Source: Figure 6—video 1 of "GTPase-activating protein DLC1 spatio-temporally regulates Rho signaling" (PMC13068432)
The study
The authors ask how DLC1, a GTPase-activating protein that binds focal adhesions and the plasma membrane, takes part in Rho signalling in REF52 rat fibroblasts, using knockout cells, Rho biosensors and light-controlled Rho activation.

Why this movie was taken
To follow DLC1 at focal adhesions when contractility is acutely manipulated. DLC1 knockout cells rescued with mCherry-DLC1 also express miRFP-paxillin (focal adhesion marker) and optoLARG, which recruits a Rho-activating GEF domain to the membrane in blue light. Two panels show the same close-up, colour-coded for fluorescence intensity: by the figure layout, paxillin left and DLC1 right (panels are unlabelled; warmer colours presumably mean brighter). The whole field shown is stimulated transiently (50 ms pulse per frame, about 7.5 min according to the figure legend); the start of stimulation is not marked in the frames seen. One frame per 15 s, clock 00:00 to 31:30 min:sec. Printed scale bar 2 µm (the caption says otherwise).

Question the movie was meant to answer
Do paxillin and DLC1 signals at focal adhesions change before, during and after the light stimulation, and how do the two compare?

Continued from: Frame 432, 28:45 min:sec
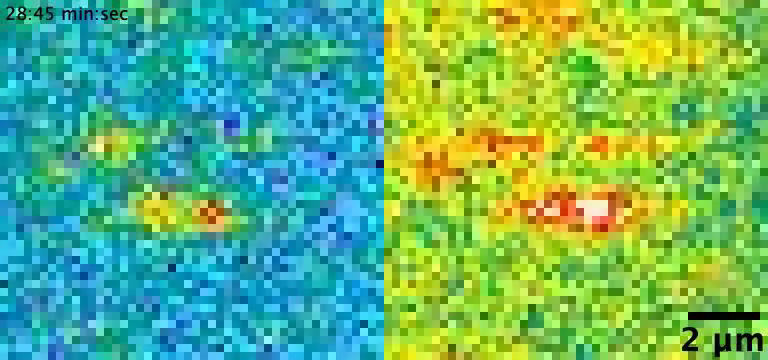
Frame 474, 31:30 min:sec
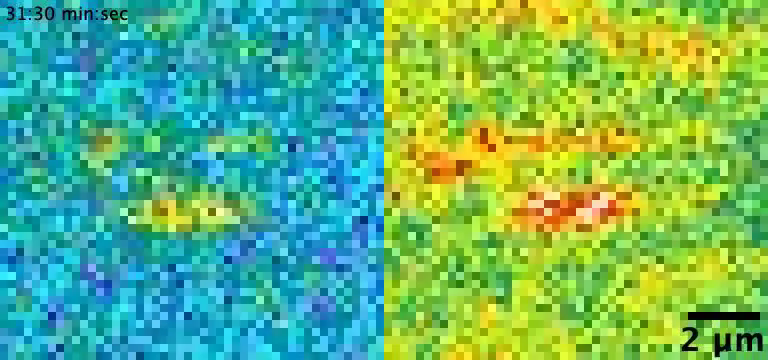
The adhesions end the movie relaxed, almost twenty minutes after Rho activation stopped, with DLC1 in the long one back at about its starting level and paxillin below its own. The two paxillin clusters at 28:45 merge by 29:30, and a denser core at 30:30 is gone by 31:00, so neither change lasts. DLC1 still marks the streak clearly, with flickering bright spots, but no longer fills it with peak signal, and the streak is about 3 µm long compared with about 4 µm at the start.

The left pair keeps faint paxillin while its DLC1 gathers into two compact spots by 31:00. The right-hand site fluctuates, ending with a DLC1 streak and a thin paxillin streak, so its integrin-based core probably never fully disassembled.

Across the movie, paxillin in the long adhesion rose with stimulation and fell after it. DLC1 first dipped slightly, recovered during stimulation, rose steeply when the light went off and then eased back over about ten minutes. Lower tension may favour DLC1 binding, briefly strengthening the Rho brake as adhesions relax. One region without quantification, tension or GAP readouts cannot prove this, and slow changes unrelated to the light remain possible.

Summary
Focal adhesions couple integrins to contractile actin. RhoA raises tension through ROCK and myosin, while DLC1 promotes Rho inactivation. Adhesions were roughly steady before the stimulation bar appeared at 01:30. From about 02:30 to 03:00 paxillin built up in the long adhesion, which densified with little lengthening, and in the left pair; the top adhesion followed modestly and the small right-hand one from about 06:00. DLC1 in the long adhesion was slightly low from about 03:00 to 06:30, as was the signal between adhesions, then recovered to about its starting level or a little above. The left pair also gained DLC1 late in stimulation.

The bar was last present at 11:30. Within two to three minutes the adhesions lost most of their extra paxillin and the top one went far below its starting level, while DLC1 in the long adhesion rose steeply to a peak at 13:00–13:30. DLC1 stayed high for several minutes and then declined gradually, with brief rebounds, to about its starting level by 24:00, where it remained. Paxillin drifted somewhat below its own. Falling tension probably drives the paxillin loss, but neither tension nor Rho activity was measured.

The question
Partly answered. Both proteins change at adhesions, but out of step. In the long adhesion, compared with the start, at 04:45 paxillin is higher while DLC1 is slightly lower. Late in stimulation (09:00–11:30) paxillin is at its highest and DLC1 near or slightly above its start. At 13:15 paxillin is falling while DLC1 is greatest. By 20:00 paxillin is back to its start and DLC1 still somewhat enriched; by 24:00 DLC1 has returned too. Relative to paxillin, DLC1 is therefore low throughout stimulation and high just after it. This fits work in which DLC1 binds folded talin R8 and is released by force [PMC6054372], or competes there with paxillin [PMC4938799]. The early dip is small but lasts many frames; because the surroundings dim too, release from the adhesion itself is less certain. The late recovery breaks any simple inverse relation in absolute amounts. Intensities read from a colour code that saturates at the top are approximate, and one region without an unstimulated control cannot prove causation. The bar lasted about 10 minutes, not the stated 7.5.

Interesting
1. DLC1 signal between adhesions changes too. During stimulation it falls on one side of the field and rises on the side toward which the adhesions move; after the light it rises beside the long adhesion. The membrane or cytosolic pool may be redistributed by contraction and relaxation, or focus may shift. High confidence in the change, low in its cause. Test: TIRF with a membrane reference and background-corrected adhesion intensities.

2. The top adhesion keeps DLC1 at 13:15 and 20:45 with almost no paxillin by then. DLC1 may bind a partner that outlasts paxillin, such as refolded talin, marking remnants for low Rho activity. Moderate confidence. Test: image talin alongside, use DLC1 talin-binding mutants, compare FRAP and add a Rho biosensor.

3. Several adhesions move together by about 1.0–1.3 µm during the light, at about 0.13 µm per minute for the long one, compared with almost no movement along this direction before it. The long one slows to about 0.03 µm per minute a few minutes after the light ends, and finishes about 1 µm shorter. The timing favours contraction dragging the adhesions or the cell margin, though stage drift cannot be excluded. High confidence in the displacement and its timing, moderate in sliding. Test: fiducial beads with traction force microscopy, with and without myosin inhibition.

